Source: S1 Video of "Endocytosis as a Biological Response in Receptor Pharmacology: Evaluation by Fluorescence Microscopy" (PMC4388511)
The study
The authors develop an image-analysis method for following the cellular distribution of G-protein coupled receptors in living cells, and use it to compare agonist drugs. The test receptor is the human mu opioid (MOP) receptor fused to yellow fluorescent protein (YFP), stably expressed in Flp-In T-REx HEK293 cells.

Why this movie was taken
To compare four treatments in cells expressing both MOP-YFP and, after doxycycline induction, the serotonin 5-HT2C receptor tagged with Cerulean. Only MOP-YFP is shown (greyscale, brighter means more receptor signal). Labelled panels: top left, DAMGO 10 µM (an enkephalin analogue); top right, morphine 10 µM; bottom left, sufentanyl 1 µM; bottom right, morphine 10 µM plus serotonin 10 µM (spelled "Serotonine"). Each panel is a different field. Live epifluorescence, 63x oil objective, 37 °C; each frame is a maximum projection of 15 planes 0.49 µm apart. One frame per minute, printed clock 00:00 to 15:00 (minutes). Drugs were perfused into the chamber; the exact moment is not marked. No scale bar.

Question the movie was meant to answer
Does the distribution of the MOP-YFP signal in the cells change during 15 minutes of each treatment, and if so how, when and how much does this differ between panels?

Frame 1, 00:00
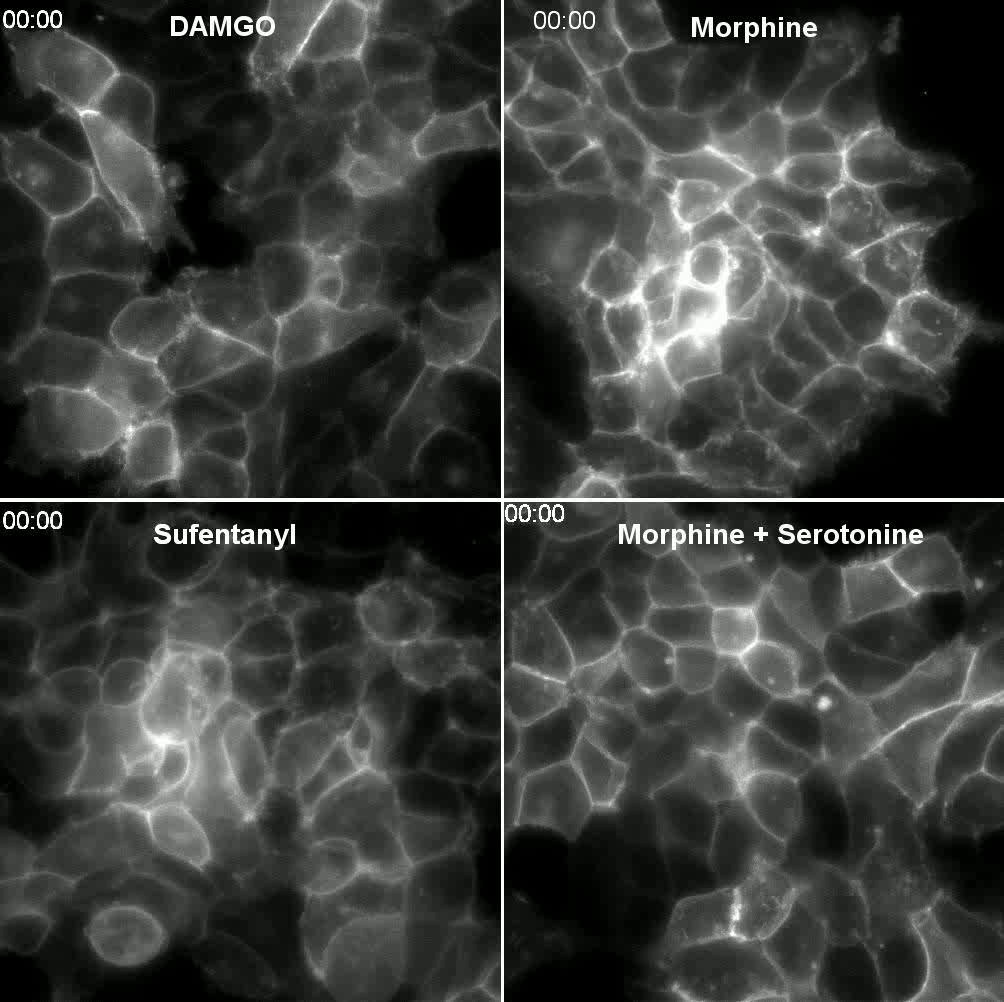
These HEK293 cells hold most of their resolvable MOP-YFP at the plasma membrane, the expected distribution for a receptor awaiting an extracellular ligand. In all four fields the receptor outlines the cells, strongest where neighbours touch and two receptor-bearing membranes lie side by side. The cell interiors are mostly smooth and dim, though some of that haze is out-of-focus membrane carried into the projection. A few cells already contain bright spots, for example beside some nuclei under DAMGO, probably receptor in biosynthetic or endosomal compartments. Edge cells of the morphine colony also carry curled bright structures that could be internal compartments or folds and ruffles of the surface membrane. All of these must be discounted later. Brightness varies between cells, so each cell is best compared with itself.

From other work, agonist-bound MOP activates Gi/o, is phosphorylated on its tail by GRKs, recruits β-arrestin and enters clathrin-coated pits that deliver it to endosomes, for recycling or degradation. DAMGO and sufentanil usually drive this strongly; morphine, a partial agonist that promotes only limited tail phosphorylation, internalizes MOP weakly in HEK293 cells (PMC6504784). Serotonin acts on the unseen 5-HT2C receptor, which couples to Gq and can activate PKC, so the fourth field asks whether that second pathway lets morphine internalize MOP. Endocytosis should appear as membrane signal breaking into intracellular puncta; no widespread redistribution is evident yet.

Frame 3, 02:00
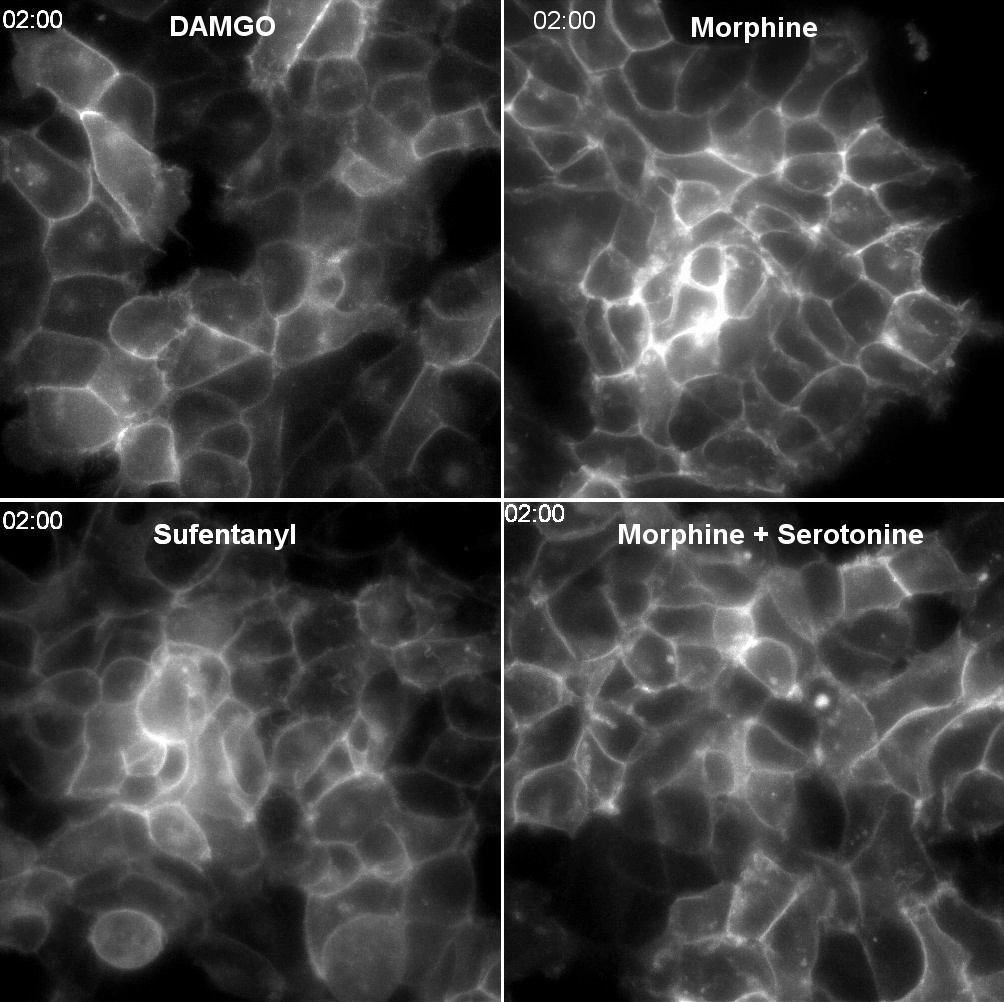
MOP-YFP stays mainly at the plasma membrane in all four fields: the receptor still forms continuous cell outlines, and no field has gained a widespread population of puncta. Even the DAMGO and sufentanil cells show no clear endocytosis yet. Because drug arrival is unmarked, this could mean that agonist has only just reached them, or that receptor is gathering in coated pits too small to resolve here.

The cells' surfaces are more active than their receptor traffic, above all under morphine plus serotonin. There the cell borders shift about twice as far as in the other fields during the first minute, then move less during the second, and one bright contact between two lower cells weakens. Gq-driven calcium and actomyosin contraction could do this, but so could ordinary motility, the start of perfusion or a focus shift. Under DAMGO, a cell beside the gap spreads a thin lamella. In the morphine colony's edge cells, curled bright structures fade or rearrange within two minutes, which fits membrane ruffles better than stable internal compartments.

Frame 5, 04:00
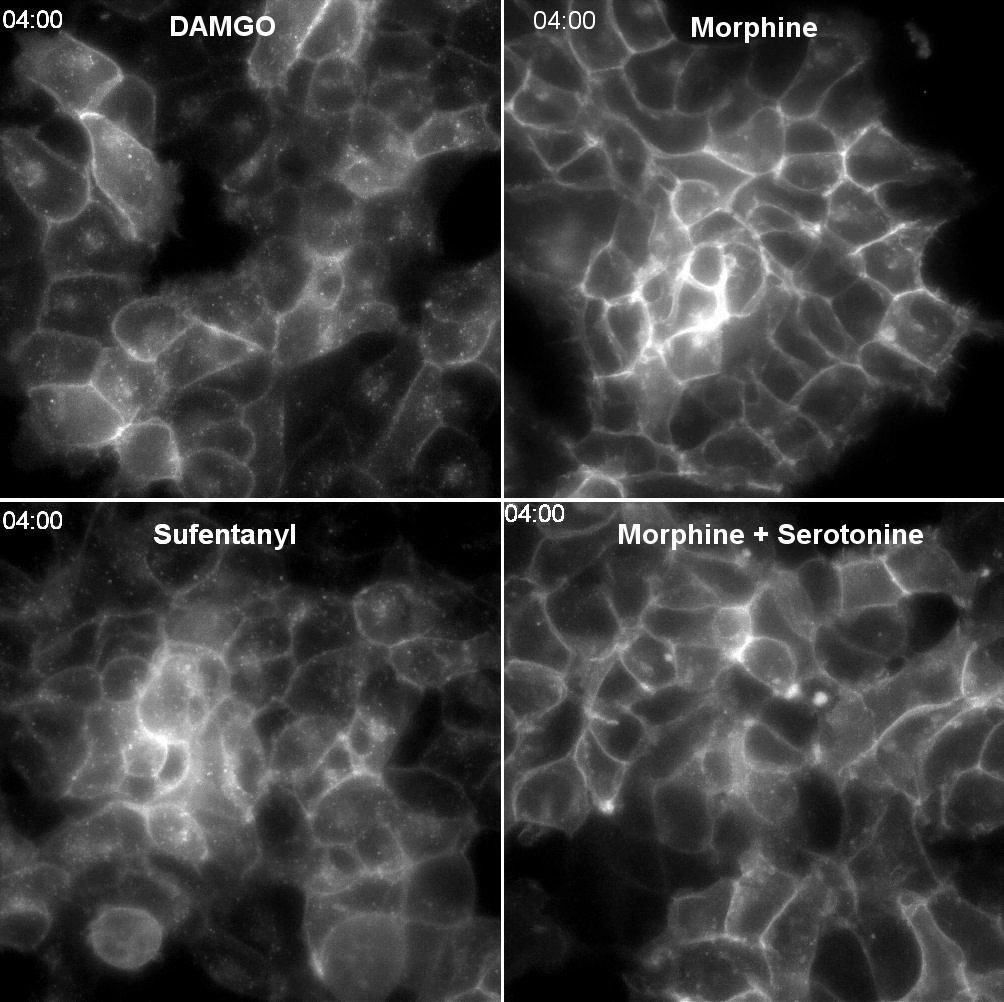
Agonist-driven endocytosis of MOP has become visible in the DAMGO and sufentanil fields. Under DAMGO, a few faint spots at 03:00 become many fine puncta by 04:00, scattered through most cells and clustered beside some nuclei. Several cell outlines, such as those of the cells along the left edge, turn fainter and less even, as expected if the puncta draw on surface receptor. Sufentanil cells gain similar but less conspicuous puncta, partly masked by out-of-focus haze, while their outlines largely persist. The smallest dots could still be coated pits or clusters on the upper or lower membrane, which the projection merges with the interior; the perinuclear groups are more probably early or recycling endosomes.

Morphine-bound receptor shows no comparable shift, and its outlines stay continuous. Under morphine plus serotonin, MOP also remains mostly peripheral, and the large bright spots were there earlier, so any serotonin-assisted internalization is not yet evident. The early burst of border movement in these cells has subsided to about the level of the other fields, so the shape change came before any visible receptor uptake.

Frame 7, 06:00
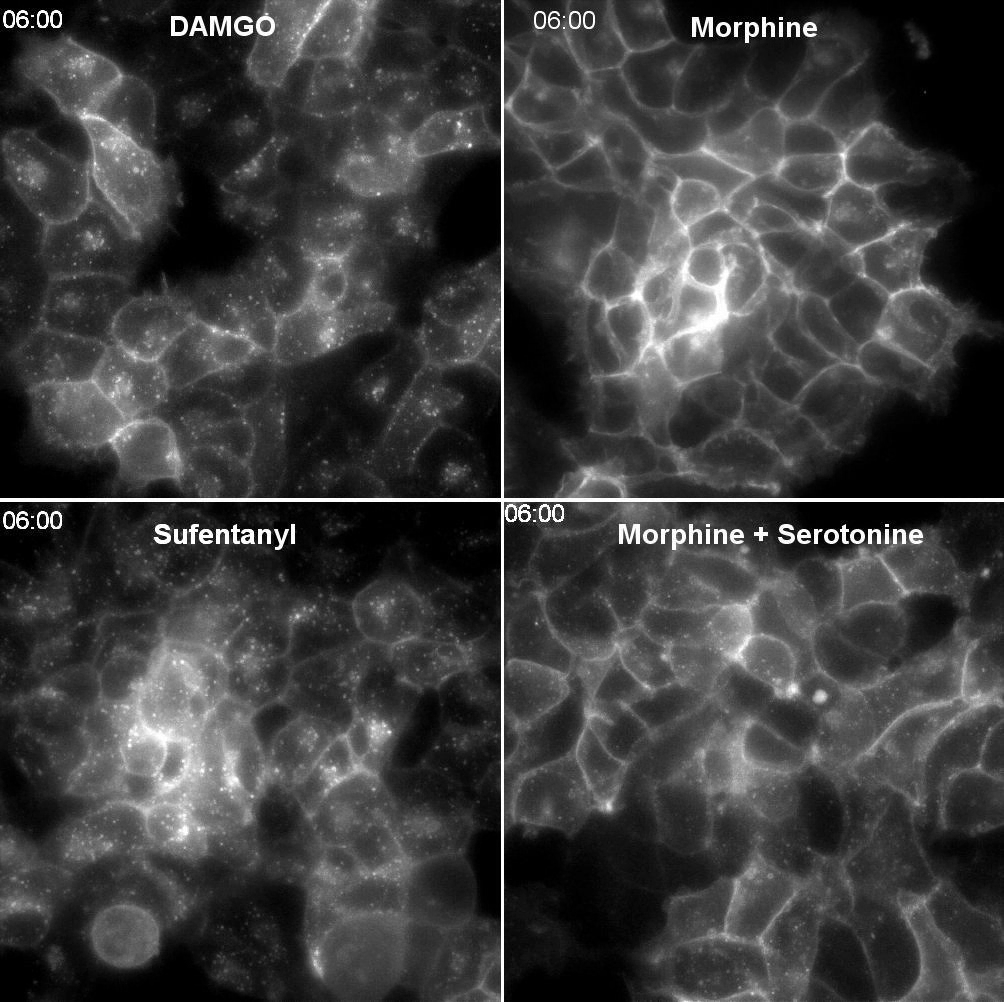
MOP endocytosis has advanced from scattered fine carriers to larger, receptor-rich endosomes in the DAMGO and sufentanil cells. Under DAMGO, puncta brighten and gather beside many nuclei while outlines thin further. Under sufentanil, the change is now almost as widespread: sparse dots at 04:00 become abundant by 06:00, and several borders fade. The sufentanil puncta rise only about half a minute behind those under DAMGO, a gap small enough to come from drug arrival alone. Probably, incoming vesicles fuse into early endosomes that dynein draws along microtubules toward the cell centre; one-minute sampling cannot trace individual vesicles.

Under morphine plus serotonin, fine puncta now appear. They first rise above the starting level at 05:00 and have about doubled from 04:00 to 06:00, in the upper left cells, the lower cells and the spread cells toward the right, although most outlines persist. Morphine alone still leaves MOP in continuous outlines with no comparable puncta. This is the first hint that 5-HT2C signalling, possibly through PKC, helps morphine-bound MOP internalize, but dots this small could still be surface clusters.

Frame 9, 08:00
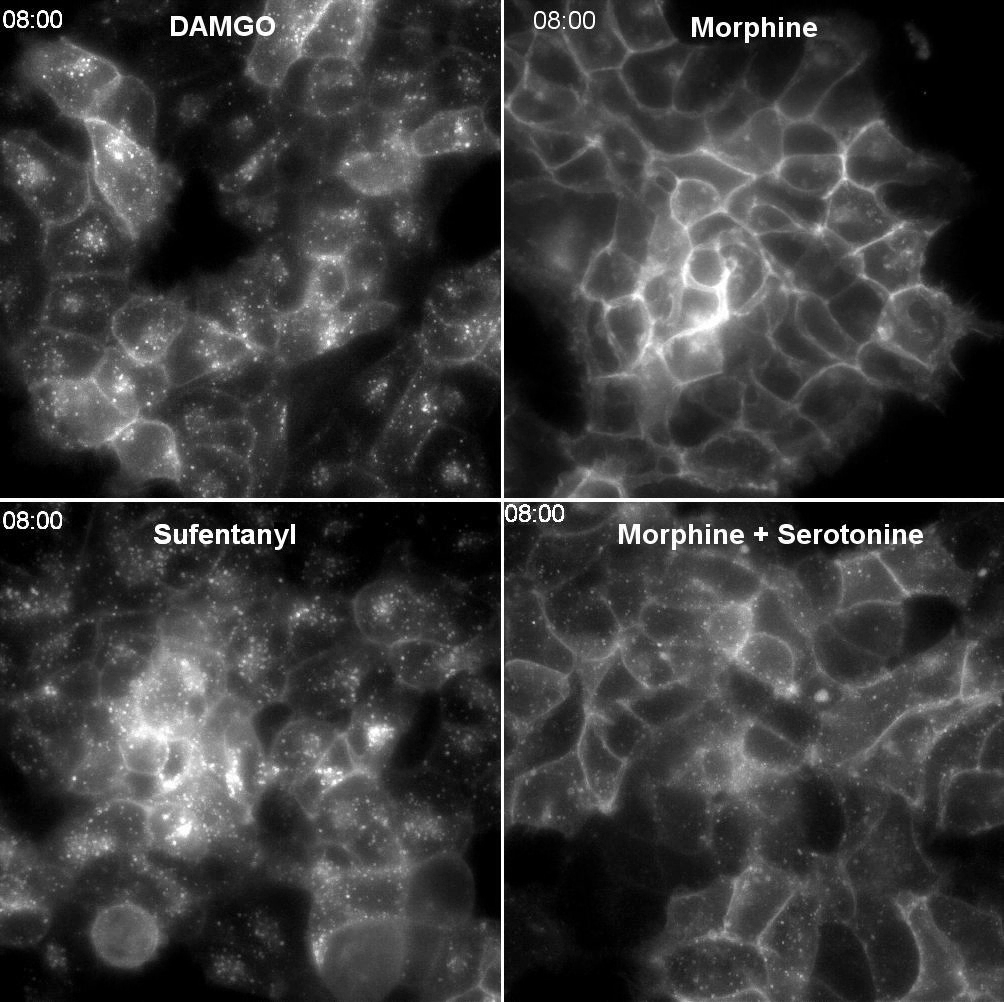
MOP-YFP is now passing from the surface into endosomes in bulk in both strong-agonist fields, and the sufentanil cells have caught up with DAMGO in the number of puncta. Between 06:00 and 08:00, sufentanil puncta brighten and crowd into clusters, many beside nuclei, while outlines in the upper and left parts of the colony fade almost into the haze. DAMGO cells follow the same course, with brighter groups and thinner borders. Border signal has fallen to roughly half of its 01:00 level in both fields. Part of that is fading of the dye, since the morphine borders have also lost about a quarter, but the extra loss together with the gain in puncta is best explained by surface receptor moving inward faster than recycling returns it.

Under morphine plus serotonin, puncta have become brighter and more numerous in many cells, strengthening the case for serotonin-assisted endocytosis. They remain small and scattered, with little perinuclear clustering, and many outlines persist, so internalization here is probably slower, later or only partial; some dots may still be coated pits.

Morphine alone leaves MOP in continuous outlines that dim along with the whole field, as bleaching would cause. A few compact spots in its edge cells rearrange, but the number there does not rise, which argues against a general drift of receptor inward.

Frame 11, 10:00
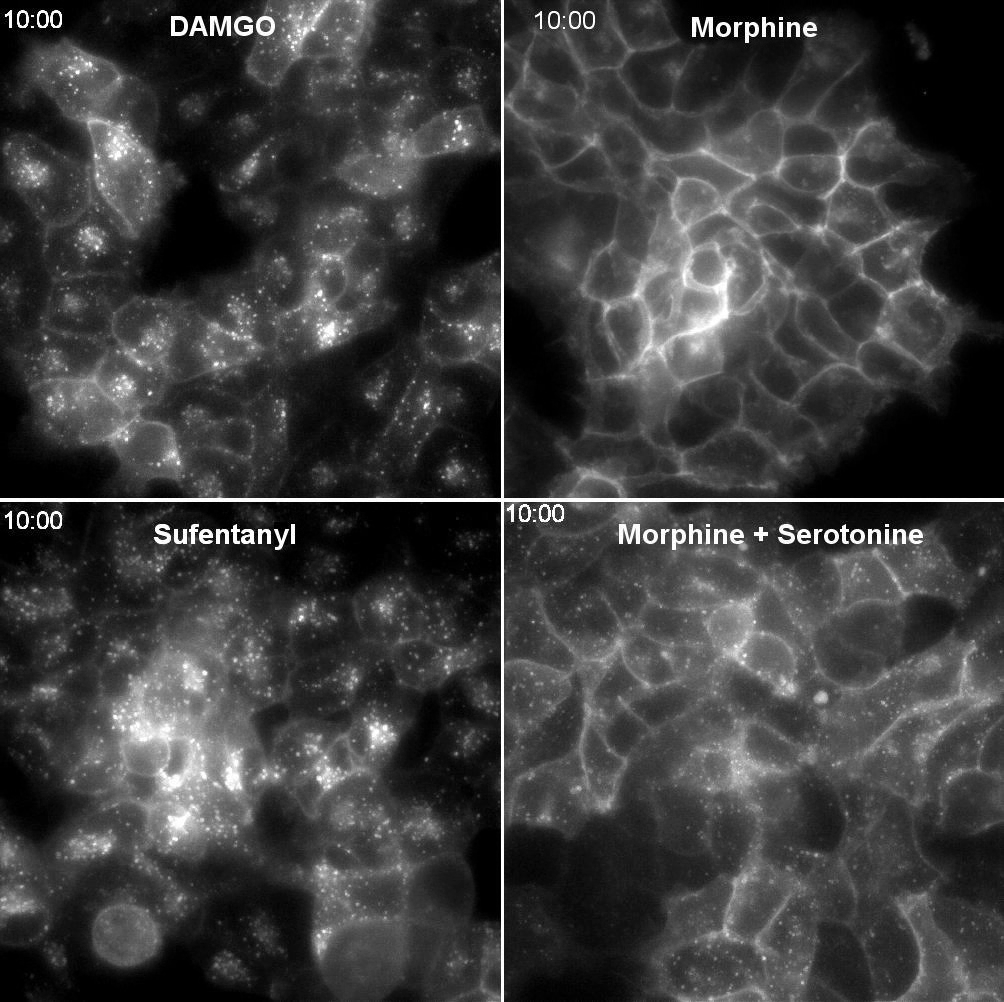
MOP trafficking in the strong-agonist cells is shifting from uptake toward sorting: the number of visible puncta has stopped rising, and receptor already inside is being consolidated into brighter, more closely grouped endosomes. Under DAMGO, scattered fine puncta give way to compact groups beside nuclei, clearest in the cells left of the gap, and sufentanil cells show coarser, more separate puncta in similar clusters. Fusion of early endosomes and dynein-driven transport toward the cell centre would explain this. Faint outlines persist in both fields, so some receptor remains at, or is recycling to, the surface; the frames cannot tell which.

Under morphine plus serotonin, puncta grow more numerous and distinct, including in the central cells and the spread cells toward the right, while some borders soften. The haze across this whole field steps up at 09:00, but border contrast does not, so the gain in puncta is probably not just a brighter or sharper picture. They stay mostly dispersed, so receptor is probably still entering peripheral early endosomes, about two minutes behind the DAMGO cells. Their continued build-up makes static surface clusters a less likely explanation.

Morphine alone still leaves MOP at cell borders, without visible net internalization.

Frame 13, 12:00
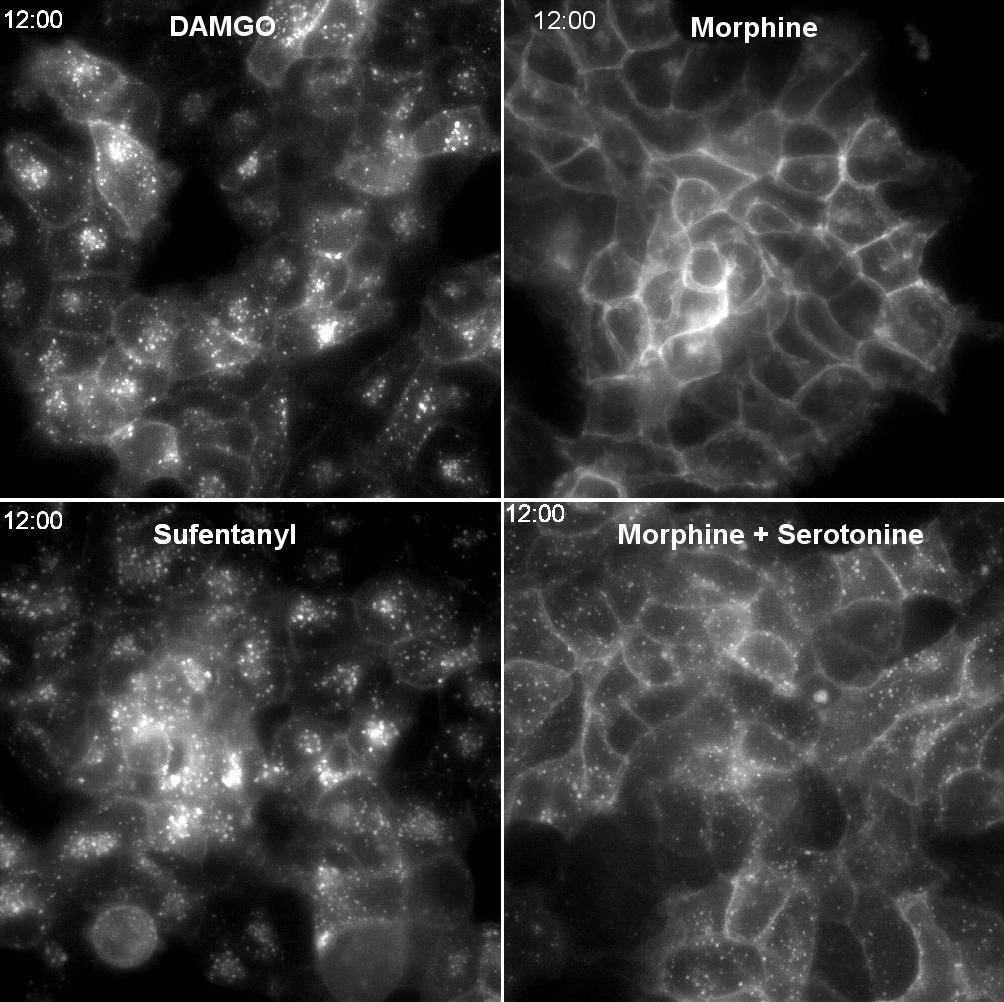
MOP redistribution is slowing toward a plateau in the strong-agonist cells, where most of the visible change is now rearrangement inside the cell. Under DAMGO, endosomes pack into tighter juxtanuclear groups and fewer fine dots remain between them, clearest in the cells left of the gap. Sufentanil cells keep their clusters in nearly the same places, with coarse puncta still spread around many of them. Uptake has not necessarily stopped: continuing endocytosis balanced by recycling would look much the same.

Under morphine plus serotonin, the response is still building. Puncta become brighter and coarser in the upper cells and the spread cells toward the right, probably as early endosomes fuse and collect more receptor. They remain dispersed and many outlines persist, so internalization is still partial. The two rounded cells near the upper centre also flatten or shift, so their softened outlines cannot be credited to endocytosis alone.

Morphine alone still leaves MOP in continuous outlines, without a comparable endosome population.

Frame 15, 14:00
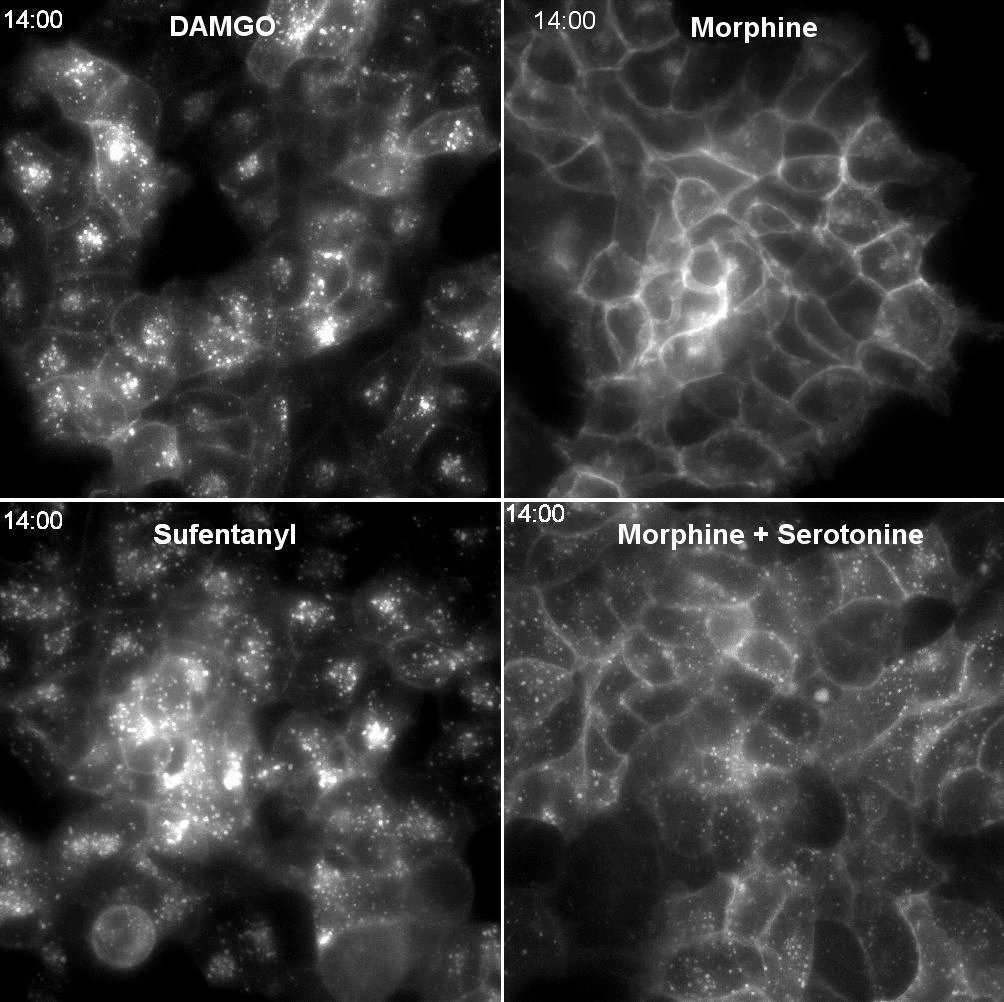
The strong-agonist cells are holding near their new steady state, with most visible MOP in endosomes and only modest rearrangement. Under DAMGO, the bright cell bordering the gap took up its receptor earlier and now mainly regroups it: puncta along its free side merge into coarser groups beside the large juxtanuclear cluster, without a clear net gain. Its free edge also loses sharpness and shifts, so a change of shape or focus probably contributes to its fainter outline. Sufentanil clusters keep their places while single puncta around them shuffle, so trafficking continues without clear net redistribution.

Under morphine plus serotonin, the number of puncta has stopped rising, and the slow remaining change is in how bright and how grouped they are. In the central cells and the spread cells toward the right, puncta become brighter and begin to gather, the first sign here of the regrouping seen under strong agonists. Elsewhere many stay dispersed beside persistent borders, so these cells have not reached the DAMGO-like state.

Morphine alone still leaves MOP at the surface. The ring-shaped border in the colony centre deforms and partly opens, but no puncta appear with it, which points to cell movement rather than endocytosis. One edge cell gains a handful of faint dots, too few to change that picture.

